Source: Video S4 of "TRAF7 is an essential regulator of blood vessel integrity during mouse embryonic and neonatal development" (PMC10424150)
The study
The authors made mice with a Traf7 gene that can be deleted in the whole body, using E2a-Cre, or in endothelial cells only. They compare embryos with and without TRAF7 to learn what the protein does during development.

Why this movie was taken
It belongs to a set of five movies of E9.5 embryos, two wild-type and three global Traf7 knockouts (Traf7GLOko), made alongside the still pictures of whole embryos. This one should be knockout embryo #2; no label in the frames confirms the number or genotype. One whole embryo, outside the yolk sac, is seen from the side on a black background. There is no fluorescent marker or stain; the colours are those of the tissue under the light. The paper's whole-embryo images were taken with an AmScope microscope and digital camera at 15x or 45x total magnification; the setting for this movie is not given. Single panel, 61 frames; no clock or scale bar seen, and the frame interval is not stated.

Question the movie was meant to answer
Does the embryo show visible signs of life at this stage, and if so, where and of what kind?

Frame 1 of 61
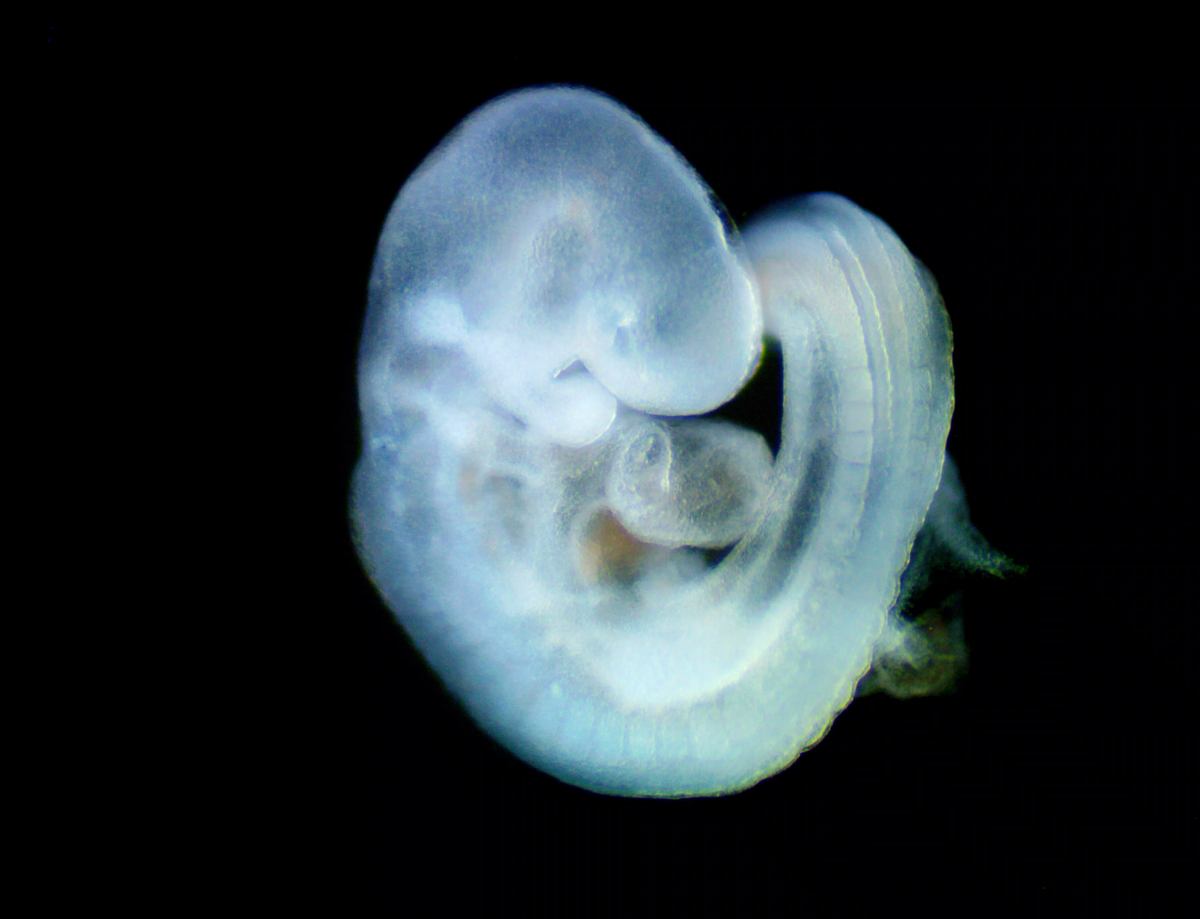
This is a mouse embryo at about E9.5, the stage when survival begins to depend on a working circulation. Normally, pacemaker activity at the venous end of the looped heart tube drives a contraction wave from atrium through ventricle to outflow tract. This pushes primitive red cells through the pharyngeal arch arteries into the paired dorsal aortae and out to the yolk sac, and cardinal and vitelline veins return them. Myocardium supplies the force, while endothelium lines the heart and vessels and senses flow. In other work TRAF7 is linked to MEKK3 signalling, which operates in endothelium, so its loss could plausibly disturb this system. The movie asks whether this probable knockout is alive, most simply by whether its heart beats.

The body plan is well advanced: the embryo has turned, the brain vesicles and first pharyngeal arch are formed, and segmented somites flank the neural tube down to the curled tail. The heart has looped and bulges beneath the arch. Red-brown colour, probably haemoglobin, is concentrated beside the heart, likely in the atrium or inflow region. The ventricle carries only a faint brown tint, probably some red cells in its lumen, while the trunk looks pale and no blood-filled trunk vessels stand out. That could mean weak flow, pooling or blood lost at dissection. A single frame cannot show whether the heart is beating.

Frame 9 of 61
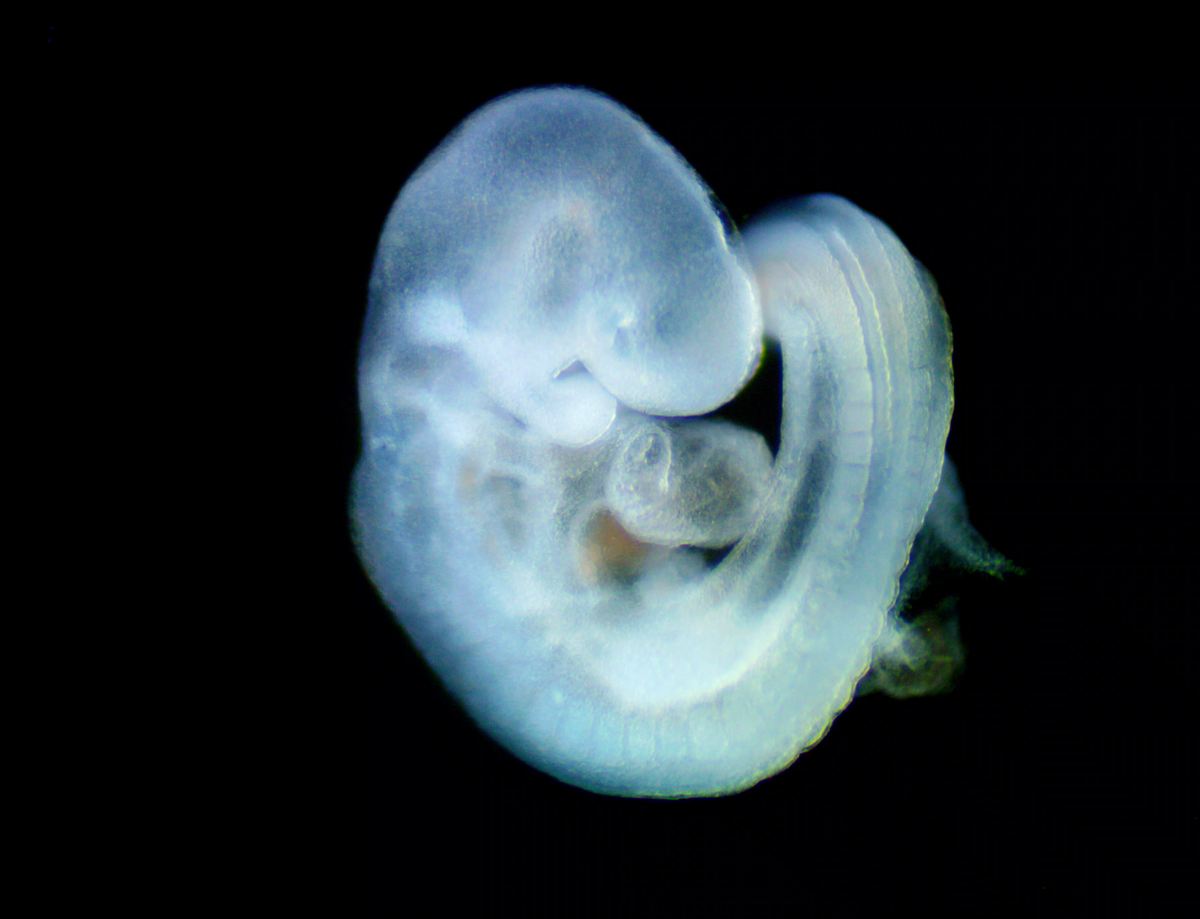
The heart is beating. From a relaxed, brown-tinted state at frame 2 the ventricle contracts at frames 4 to 5, relaxes and refills by frame 7, and is contracted again at frame 9. At each contraction its lower wall lifts away from the inflow region, its upper far wall pulls in to a more angular outline, and its brown centre greys as the pale wall thickens around a narrower lumen. The lower wall moves by only about 2% of the chamber's height, so the stroke at the surface is small. Somites and head show no such local change, which rules out drift or lighting as the cause and points to working myocardium.

The atrial or inflow blood changes too, and in the opposite sense: it reddens when the ventricle contracts and is paler at frame 7, when the ventricle is full. Blood probably shifts between the two chambers with each beat, although no single red cell can be followed. The embryo is therefore alive, with a heart whose cells are electrically and mechanically active. The frame interval is unknown, so the rate per minute cannot be given.

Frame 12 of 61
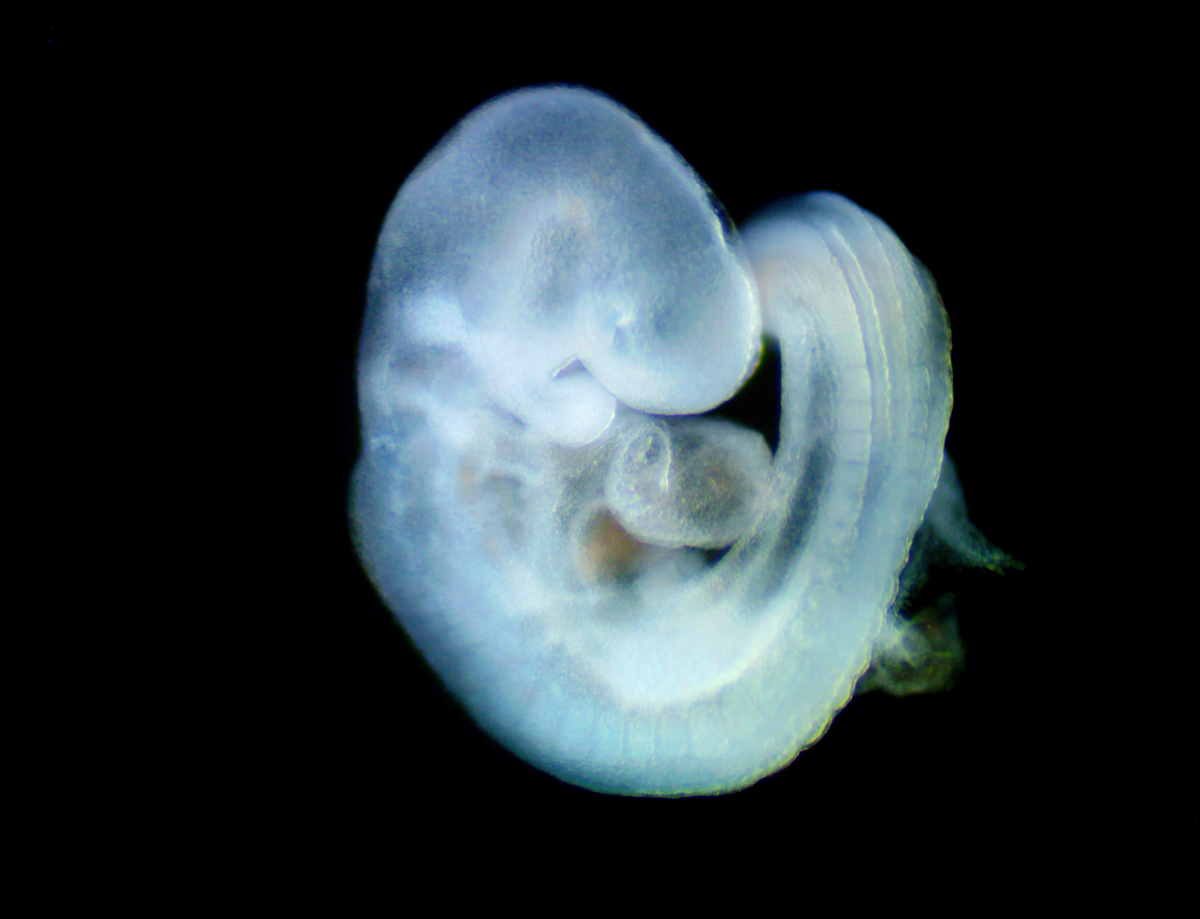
The ventricle relaxes and refills after its second contraction. It is still squeezed at frame 10, then its lower wall drops back toward the inflow region and its brown tint spreads and strengthens at frames 11 to 12. The myocardium is letting the lumen widen, and red cells enter it. The atrial or inflow blood pales slightly at frame 11 as the ventricle darkens, so blood probably passes from one to the other.

Much of the visible change is inside the chamber, which fits the normal build of the heart at this stage: the lumen is lined by endocardium, with cardiac jelly between it and the myocardium. The whole embryo also shifts slightly as one body, which is drift rather than contraction. Stillness of the trunk says little about viability, because mouse somites have not yet formed working skeletal muscle at E9.5; the heart is the only organ expected to beat.

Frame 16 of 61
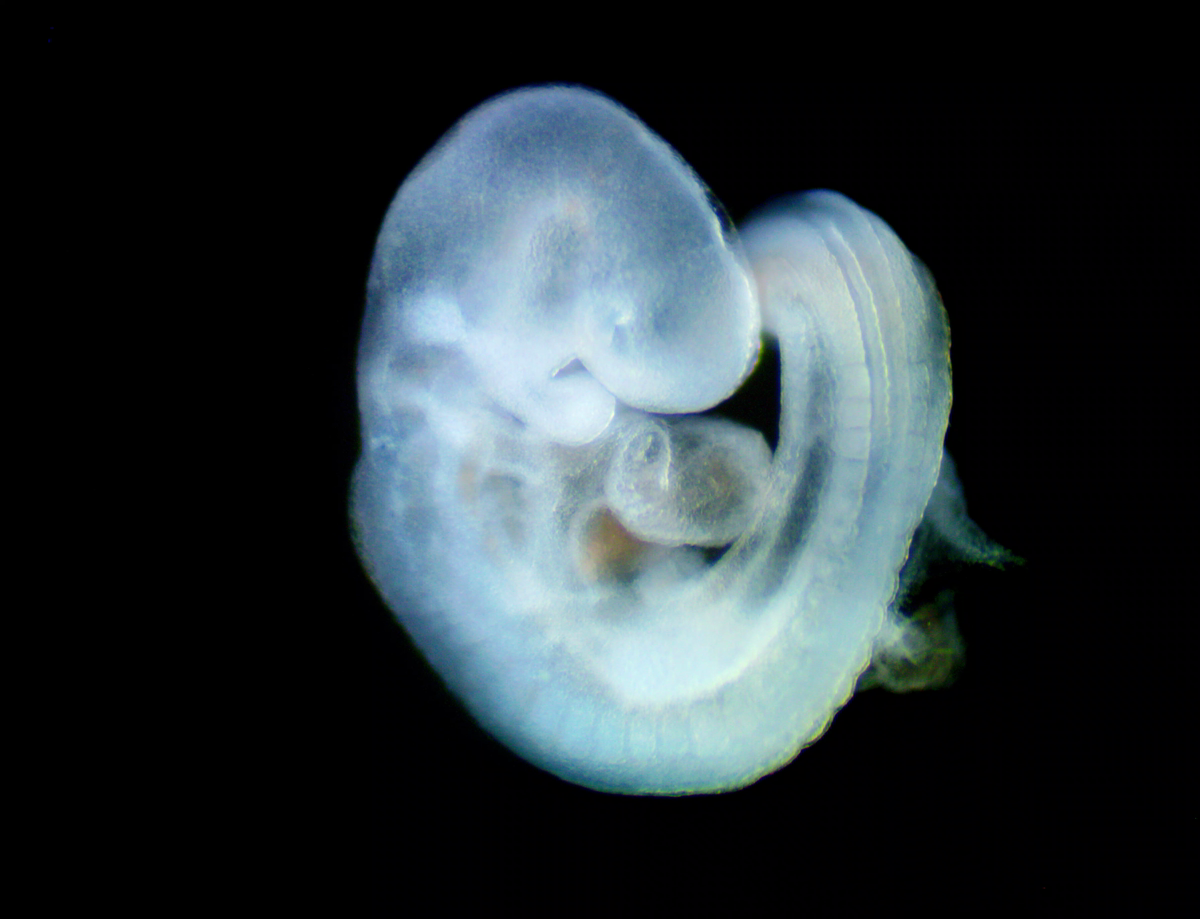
The ventricle goes through one further beat, its third since the start. It contracts at frames 13 to 15, when the lower wall lifts and the brown centre greys, and it relaxes again at frame 16, when the wall drops and the tint returns. The contractions have begun about every five frames, so the pacemaker is driving the heart with a fairly regular rhythm. The atrial or inflow blood is reddest at frame 14, close to full ventricular contraction, which keeps the opposite phase of the two chambers seen before.

The long dark space between the ventral trunk wall and the somites keeps its width. It could be body cavity, gut lumen or a vessel, and its identity is uncertain; if it is a vessel, it shows neither pulsation nor a visible column of red cells. The heart therefore beats, but the movie does not show where the blood goes after it leaves the ventricle.

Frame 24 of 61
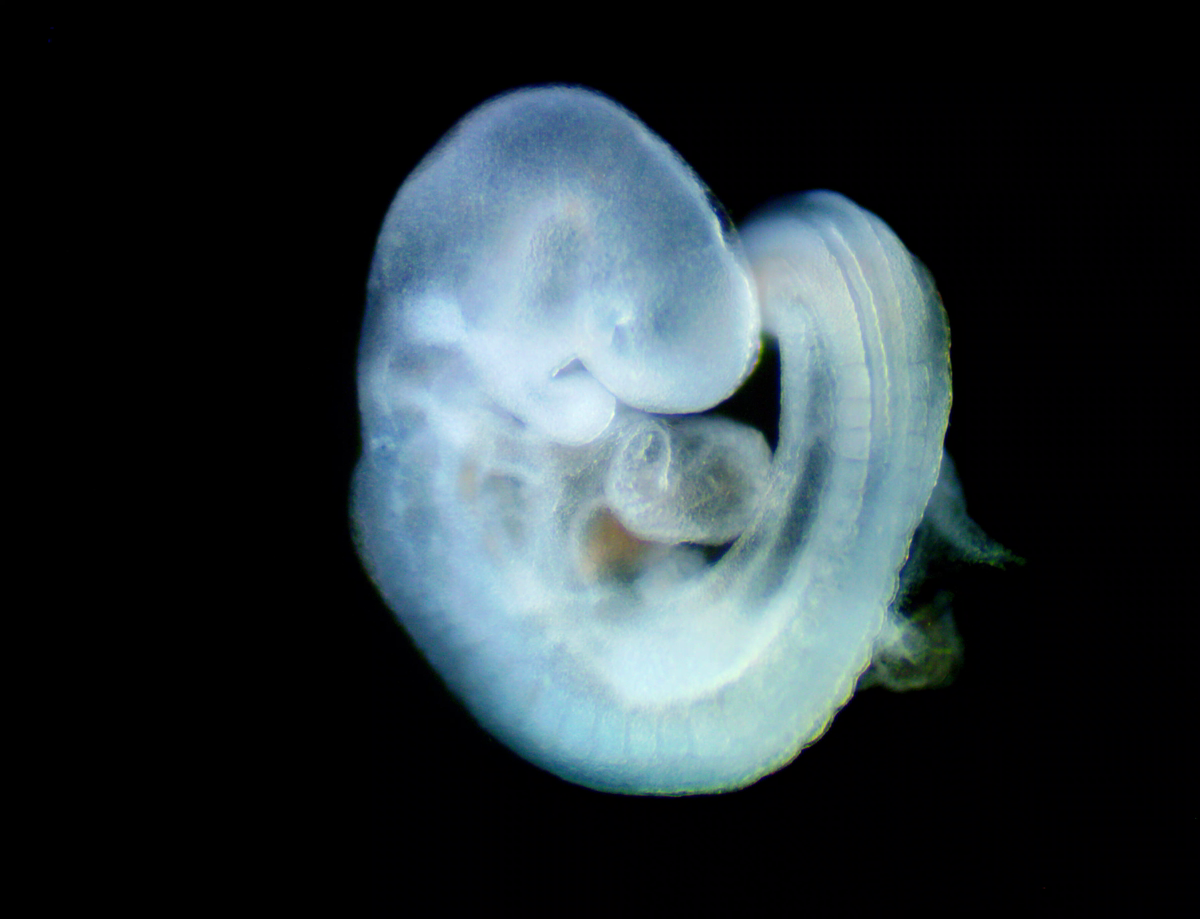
The ventricle completes two more beats, contracting at frames 18 to 20 and again at frames 23 to 24, with a relaxed, brown-filled state at frames 21 to 22 between them. In the contracted state the far wall is thicker and paler, a pale oblique streak crosses the chamber, the remaining brown is patchy and closer to the far wall, and the lower wall lifts. A narrowing lumen would produce all of these: the inner wall closes in, displaces red cells and brings wall tissue or early trabeculae into view. Each contraction starts abruptly, within about one frame, and relaxation takes two or three, as expected of an active squeeze followed by slower refilling.

The atrial or inflow blood is not a fixed pool. It is redder while the ventricle is contracted and paler at frames 21 to 22, and its outer wall moves out slightly with the reddening, so that chamber probably fills while the ventricle empties. Transfer between chambers is therefore likely, whereas flow onward into the arteries is not visible.

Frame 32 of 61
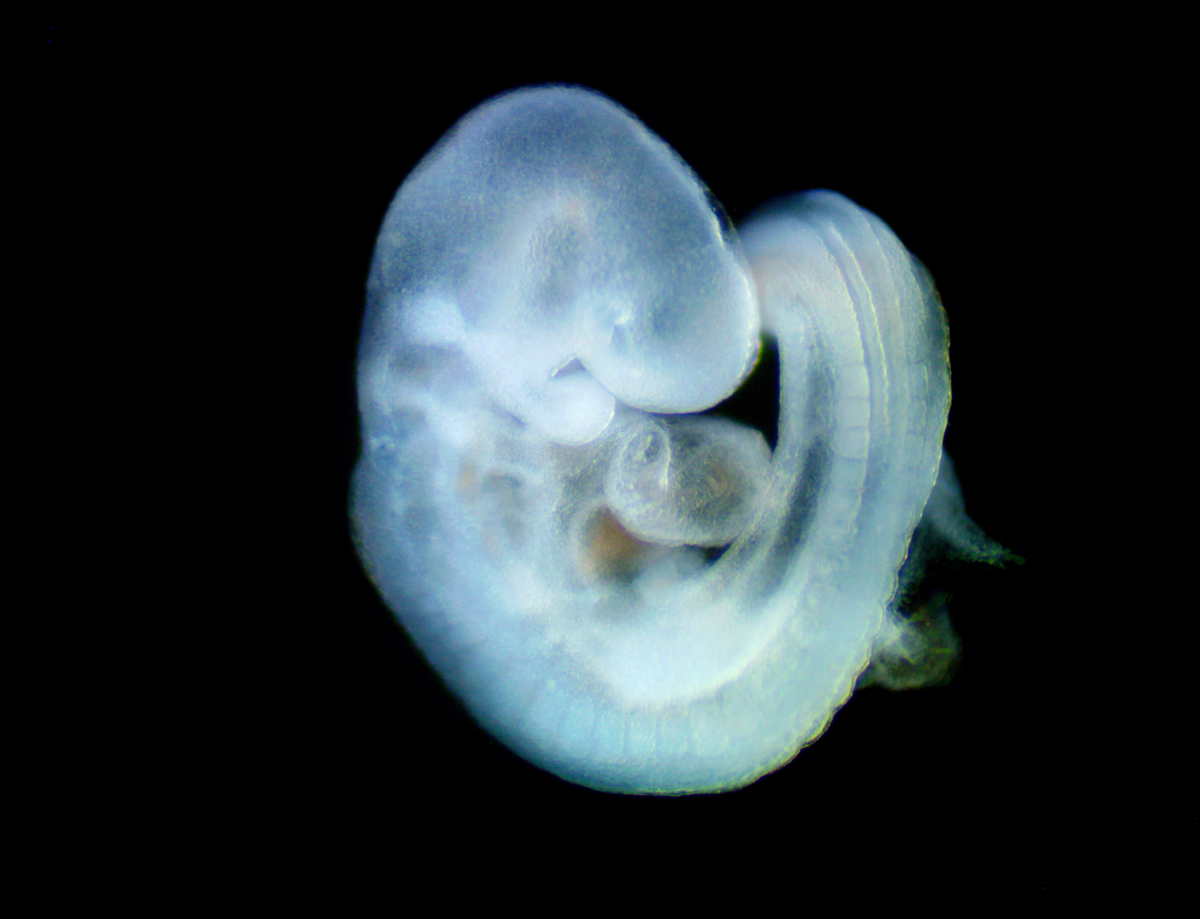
The heart makes its sixth beat of the movie, and its rhythm holds. The ventricle slowly refills over frames 25 to 28, contracts at frames 29 to 30, and is relaxed again at frame 32, when its brown centre is strong. The lower and upper walls move with the tint: the lumen is redder and the outline rounder when relaxed, and greyer with an angular far wall when contracted. The strong centre at frame 32 is therefore filled diastole, not a squeeze. The somites and the dark ventral trunk space beside it hold steady.

The atrial or inflow blood again does the reverse, paling as the ventricle fills and reddening at the contraction. The two chambers change within about one frame of each other, so this sampling cannot show whether an atrial contraction leads the ventricular one as it normally should. No blood column appears in the trunk, and how much blood each beat ejects cannot be judged.

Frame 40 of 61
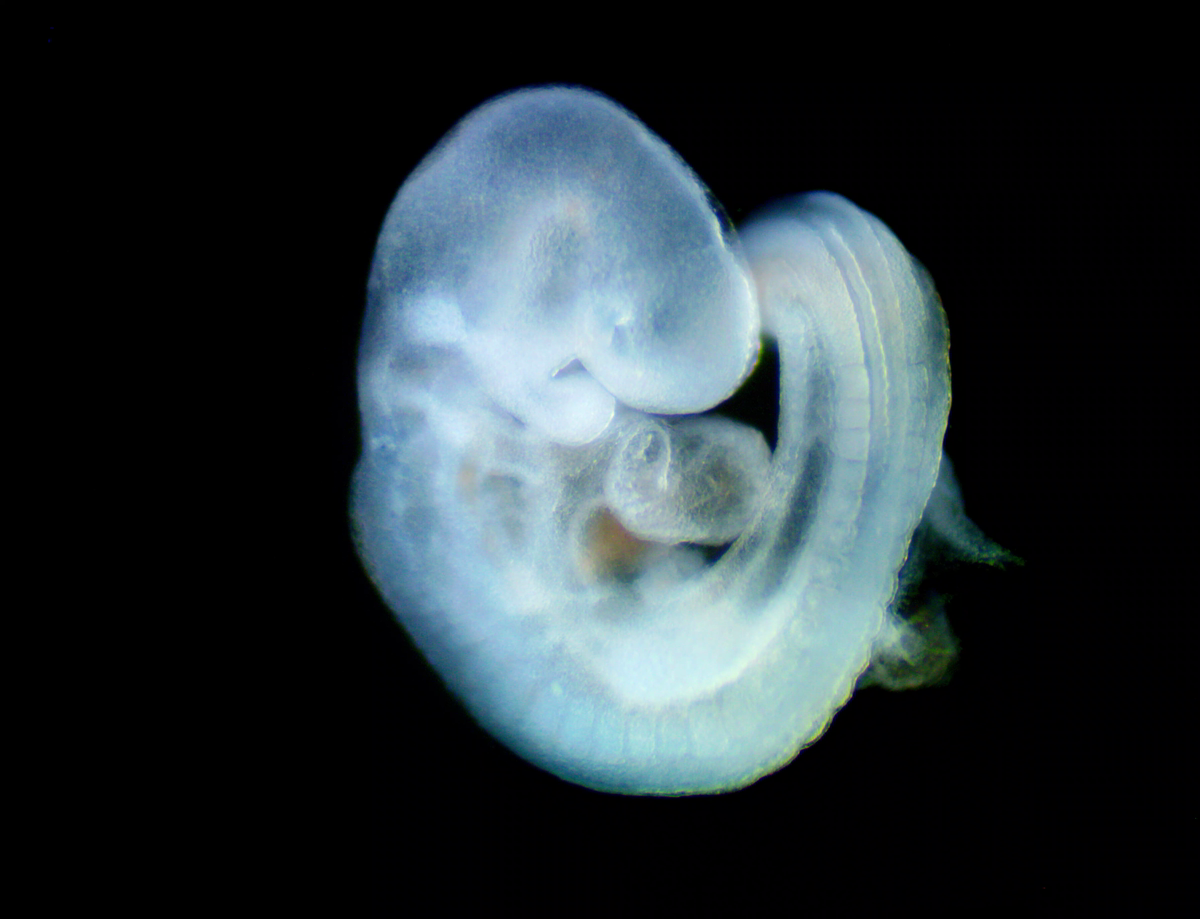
The heart beats twice more. From the filled state at frames 32 to 33 the ventricle contracts around frames 34 to 36, refills at frames 37 to 38, and starts to contract again at frame 39, so it ends grey and squeezed at frame 40 with the darkest part near the far wall. The upper far wall becomes more angular and the lower wall lifts at each contraction, so both walls report the beat. The local repeat beside steady somites shows myocardium working on a regular pacemaker signal, still about every five frames.

The atrial or inflow blood reddens at frame 35, pales at frame 38 and reddens again at frame 40, always opposite to the ventricle. That is what back-and-forth exchange between neighbouring chambers would give, with blood drawn into the ventricle as it relaxes. In other work on wild-type E9.25 hearts, the left ventricle likewise moves blood forward mainly while relaxing and lets some run back while contracting (PMC7403774). Forward delivery into the circulation remains unshown here.

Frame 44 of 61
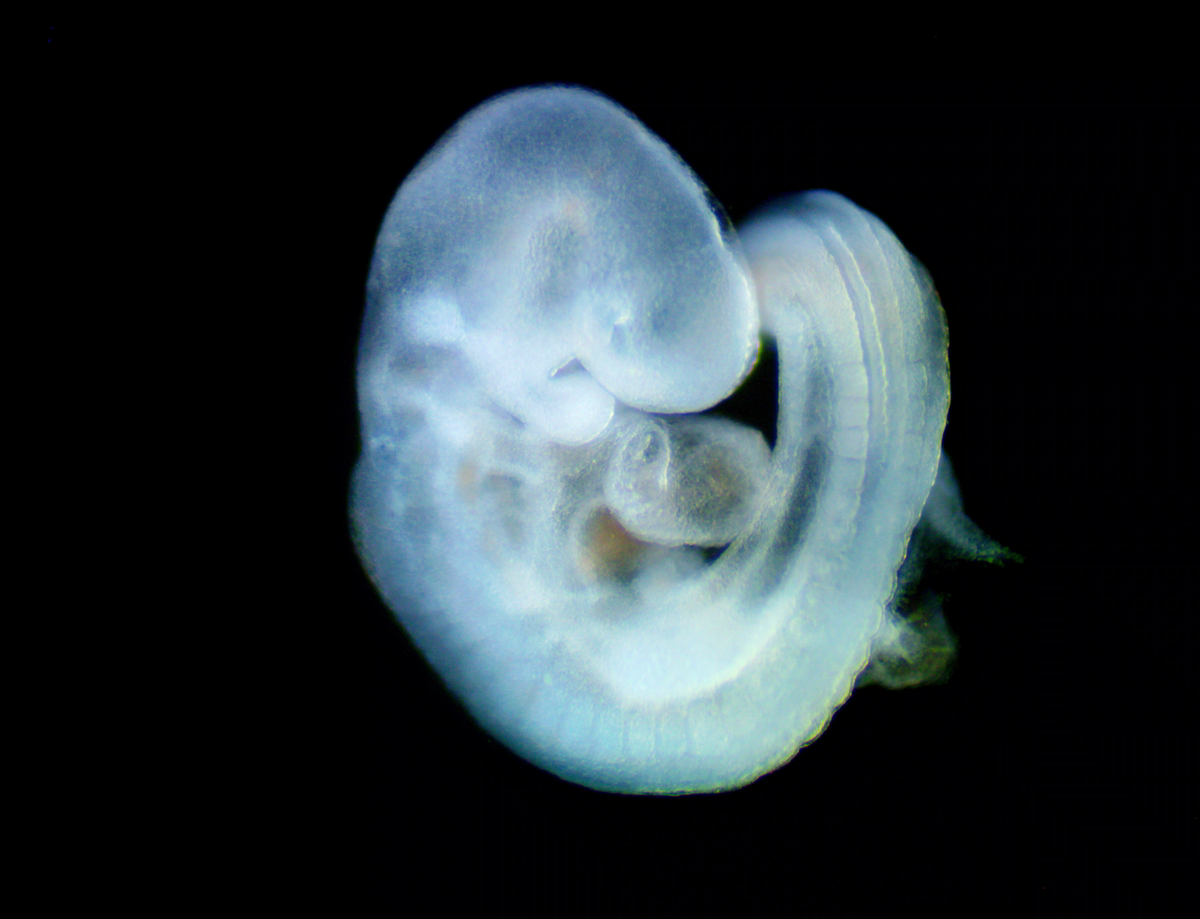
The ventricle finishes the beat it had begun and refills. It stays contracted at frame 41, then relaxes from frame 42, and by frames 43 to 44 its lower wall has dropped back and its brown centre has broadened and strengthened. This is ventricular diastole: the myocardium lets go, the lumen widens and red cells return to it. The returning brown patch therefore marks filling, not an inward squeeze.

The atrial or inflow blood pales from frame 41 to frames 43 to 44, just as the ventricle darkens. The simplest reading is that blood passes from the inflow side into the relaxing ventricle, although no single red cell can be followed across the junction. The trunk shows no filling vessel, so the visible movement is still confined to the heart.

